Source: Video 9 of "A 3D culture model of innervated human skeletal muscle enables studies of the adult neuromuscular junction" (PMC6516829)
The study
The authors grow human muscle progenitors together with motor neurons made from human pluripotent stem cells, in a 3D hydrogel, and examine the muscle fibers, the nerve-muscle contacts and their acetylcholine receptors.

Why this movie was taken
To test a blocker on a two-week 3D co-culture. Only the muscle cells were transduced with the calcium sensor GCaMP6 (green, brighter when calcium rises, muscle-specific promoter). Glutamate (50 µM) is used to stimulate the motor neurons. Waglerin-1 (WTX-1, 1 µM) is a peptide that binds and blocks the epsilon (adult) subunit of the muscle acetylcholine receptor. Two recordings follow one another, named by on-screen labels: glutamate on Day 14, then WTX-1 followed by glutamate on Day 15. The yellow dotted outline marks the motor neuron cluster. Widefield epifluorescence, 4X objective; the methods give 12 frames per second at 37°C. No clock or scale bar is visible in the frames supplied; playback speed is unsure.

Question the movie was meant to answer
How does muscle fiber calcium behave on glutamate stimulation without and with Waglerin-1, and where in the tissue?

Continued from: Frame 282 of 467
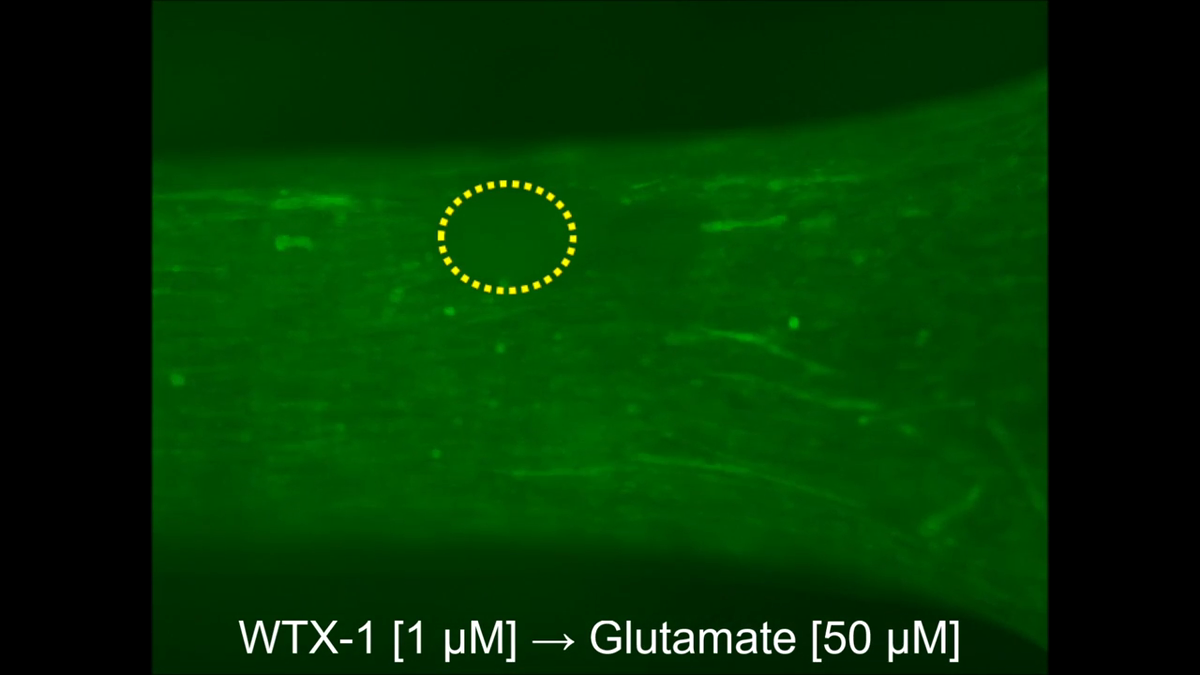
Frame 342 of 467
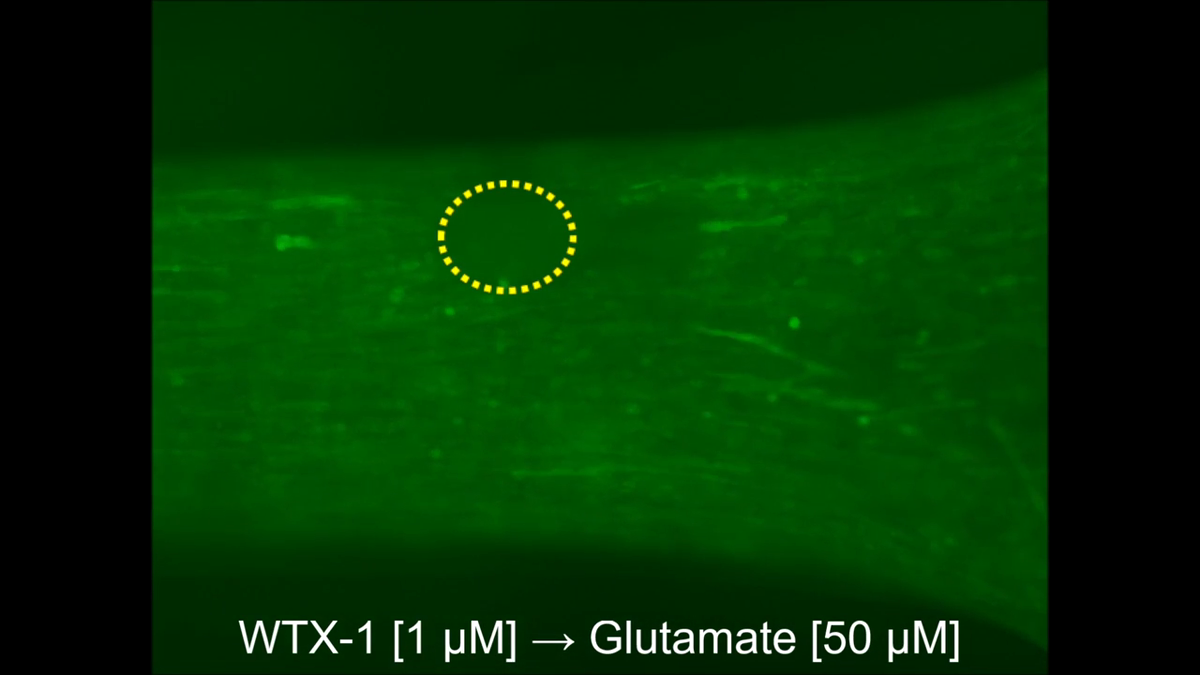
The muscle fires in regular cycles, each cell at its own interval, and these intervals keep shortening. The stubby cell between the cluster and the broad end fires near frames 292 and 319, so its interval has gone from about 33 to 30 and then 27 frames. The adjacent short fiber fires near 299 and 327, about 7 to 8 frames later each time. Two cells with similar intrinsic periods, or weak coupling, would both look like this.

The largest coincidence of this recording so far comes near 289 to 298. An obliquely oriented cell on the far side, the fibers it meets, a slanting midline fiber, the stubby cell and a long broad-end fiber near the cluster side all light within about 10 frames, and active tissue peaks near 298. It does not spread to the muscle beside the cluster, and it remains well below the Day 14 response. The cells do not stay together afterward: the slanting fiber returns near 327, while the oblique group stays quiet. Brief overlap of independent rhythms is therefore as good an explanation as shared input.

The wavy midline fiber fires near 297, 319 and 339, and a narrow-end edge streak near 297, 317 and 334, starting together and then drifting apart, as separate pacers would. A rounded cell fires only near 334.

Muscle beside the cluster stays dim, still consistent with an epsilon-receptor block.

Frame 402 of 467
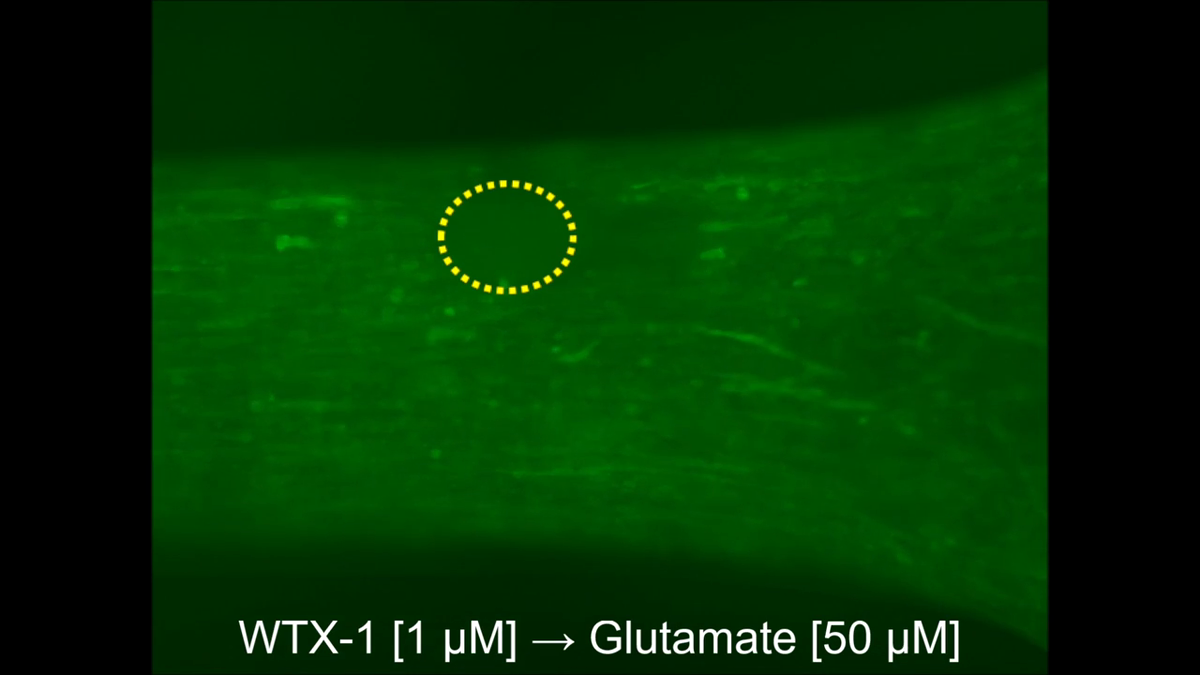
The muscle keeps firing as separate, repeating cells, most of them returning members of the same set. The wavy midline fiber fires near frames 359, 379 and 397, every 18 to 20 frames, so it loses most of its calcium signal in about 10 to 15 frames. The stubby cell fires near 344, 369 and 394 and the short fiber beside it near 354, 379 and shortly after 402. Both now run at about 25 frames, and the short fiber's lag, which had been widening, settles at about 10. A steady lag leaves weak coupling or common input possible, but its earlier drift means that two independent cells with similar periods still fit.

The obliquely oriented group on the far side, probably misaligned muscle, fires again near 359 together with fibers along the far side, about 65 frames after its flash near 294, and fades over the next 20 to 30 frames. The clearest new recruit is a long curved fiber toward the far-side attachment, which fires once at 382 and has nearly recovered by 402. Activity far from the cluster, with muscle beside it still dim, fits mostly intrinsic firing plus possible residual transmission under Waglerin-1. It does not prove the block, because glutamate's arrival can only be inferred.

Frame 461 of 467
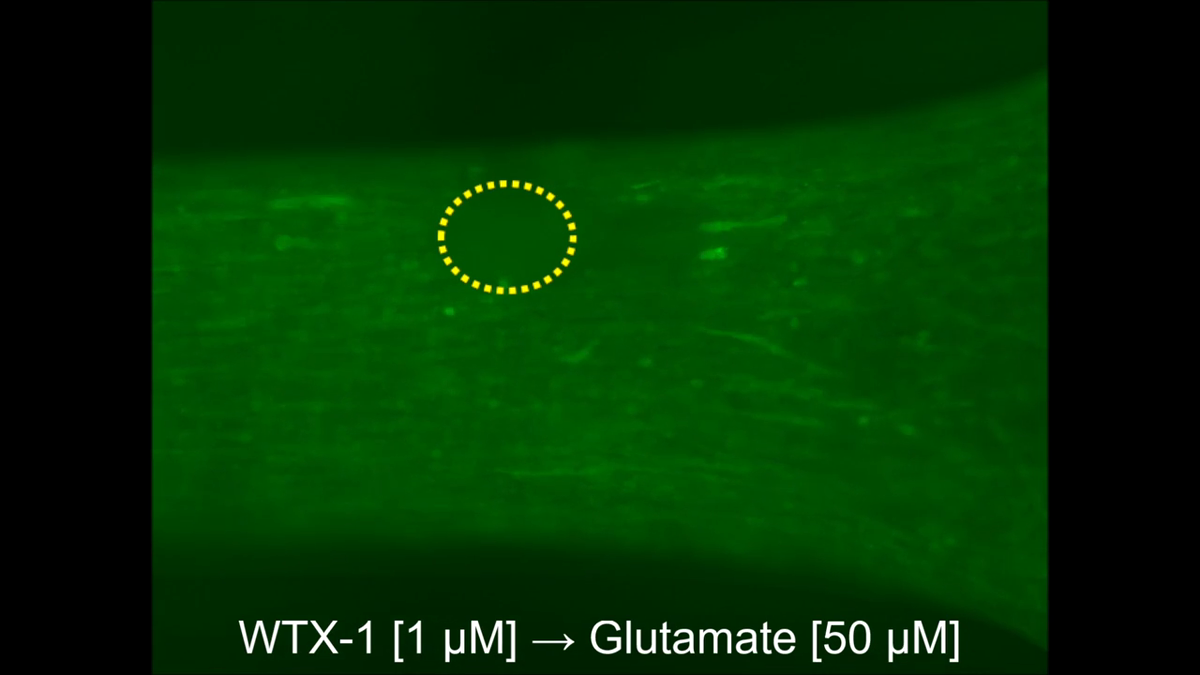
The muscle continues with a set of cells cycling calcium on their own schedules, now at their fastest. The stubby cell fires near frames 416, 439 and 459 and the short fiber beside it near 404, 426 and 449, every 20 to 23 frames. Their lag was only about 2 frames when they first fired together, widened over several cycles and has stayed near 10 while the interval shortened, so they now alternate. A shared rhythm is possible, but the drift is what two pacers with slightly different periods would also give.

The wavy fiber fires with the stubby cell at 416, then slightly ahead of it at 436 and about 5 frames ahead at 454, so that match is passing rather than locked. Its peaks are also lower than early in this recording, probably because shorter intervals leave less time to refill stores and reset channels, although sensor bleaching could contribute.

The obliquely oriented group fires again near 416 to 419, then fades, and a blurred cell brightens at 424 and is faint by 451.

No Day 14-like shared rise appears, and muscle around the cluster stays dim. That fits epsilon-containing receptors carrying most of the fast, shared transmission. Without a marked glutamate addition or a drug-free Day 15 run, the movie supports the block but cannot prove it.

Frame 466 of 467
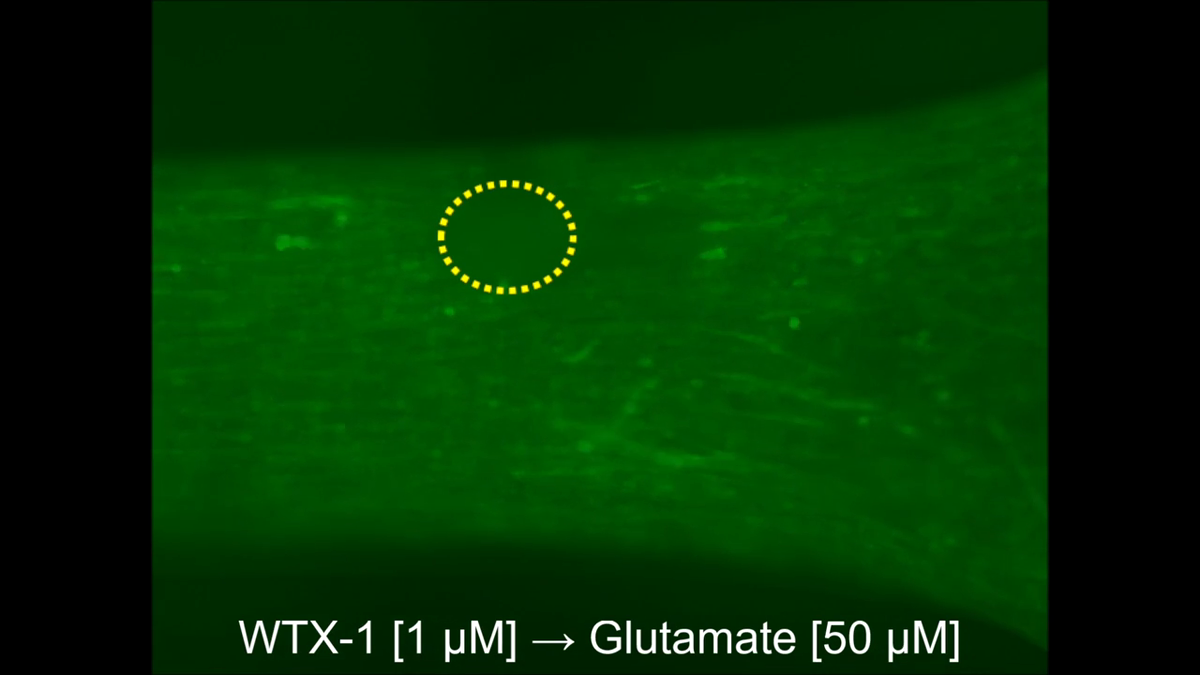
The muscle's last visible activity is another handover between small groups. The wavy midline fiber, which fired near frame 454, is well into its recovery by 464 to 466, while the stubby cell, which fired about 5 frames later, near 459, is still above rest. The difference in brightness is explained largely by that difference in firing time, so it does not show that the stubby cell clears calcium more slowly.

The obliquely oriented group on the far side is dark at 462, faint at 464 and clear at 466, together with the long fiber that it meets. These cells have now fired together near 294, 359, 416 and 466, so they probably share coupling or input, at an interval that shortens from about 65 to 50 frames. A stubby cell and a neighboring spot in the narrow end also rise by 464, and a rounded cell flashes at 466.

The group's synchrony remains local, and muscle around the cluster stays mostly dim. Residual or intrinsic activity under Waglerin-1 is still the likeliest reading.

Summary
Glutamate should excite the motor neurons, whose acetylcholine depolarizes the fibers and triggers sarcoplasmic reticulum calcium release, reported by GCaMP6. On Day 14 the muscle starts near rest (frame 1). A field-wide brightness step at frame 7, also seen outside the tissue, probably marks solution entering. A few fibers across the midline from the cluster rise by frames 7 to 10, and fibers on both sides of the cluster join almost together at 13. That shared rise gives way to staggered firing (frame 73), with fast rises, slower recovery and fairly steady intervals in individual cells (frames 79 to 101).

After the cut to Day 15 at frame 109, Waglerin-1 is present and the muscle is quiet except for scattered cells (frames 117 to 157). A similar field-wide step begins at 159, the likeliest glutamate arrival. Only a bundle along the cluster-side edge of the broad end answers at 164; it fires about three times and is mostly recovered by 242. Other cells are recruited gradually (frames 177 to 217) and then cycle separately, with intervals that shorten to the end. Activity is greatest near 298, but no tissue-wide shared rise appears, and muscle around the cluster stays mostly dim. Frame numbers are used because playback speed is unsure, and each recorded image is held for two to three frames.

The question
The movie answers this largely, but not conclusively. Without Waglerin-1, calcium rises almost together in fibers on both sides of the cluster and into the broad end (frame 13); active tissue passes 4% in one image and reaches about 8% by frame 30. With it, active tissue climbs only to about 2.5% over the 40 frames after the probable glutamate arrival (159 to 200) and never exceeds about 4.6%. The activity is local: the edge bundle (164), midline and broad-end cells (from 177), narrow-end cells (from 209) and a far-side oblique group (294 onward). The abrupt response beside the cluster is what is missing, which fits epsilon-containing receptors carrying much of the transmission. Companion recordings of the study help: salt solution alone did not excite fibers, and muscle-only tissue given Waglerin-1 still responded strongly to acetylcholine, so the peptide does not simply silence muscle. Proof is lacking because glutamate's arrival is inferred, the days differ, and no drug-free Day 15 run is shown. Residual flashes could be intrinsic, fetal-receptor driven or incompletely blocked.

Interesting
1. Some cells fire on both days. The short broad-end fiber and a stubby narrow-end cell fire near frames 40, 67 and 94 to 97 on Day 14, after the shared rise, and from 199 and 209 on Day 15, after the probable glutamate arrival. Sites that joined late on Day 14 are active again on Day 15 more often (about half) than those in the early shared rise (about a third). The late, repeating cells may therefore depend less on epsilon receptors, or may be intrinsic. Moderate confidence in identity, low in cause. Test: record before glutamate, then under a blocker of all muscle acetylcholine receptors.

2. Under Waglerin-1 the repeating cells quicken across the tissue: the stubby cell from about 42 to 20 frames, the deep curved fiber from 50 to 22, the wavy fiber from 25 to 18. The stubby cell and the deep fiber were firing before the probable glutamate arrival, so intrinsic pacing sped up by a shared factor (temperature, fresh solution, residual neural drive) is plausible. The short fiber's lag behind the stubby cell drifts from about 2 to 10 frames, which speaks against tight coupling. High confidence in the pattern, low in the cause. Test: compare tetrodotoxin, gap-junction block, solution change alone and muscle-only cultures.

3. An obliquely oriented far-side group fires together near frames 294, 359, 416 and 466. Misaligned muscle may be coupled to, or share an axon with, the long fiber it meets. Moderate confidence in the grouping, low in the cause. Test: stain axons, receptor clusters and myosin in the same tissue, and stimulate the group locally.

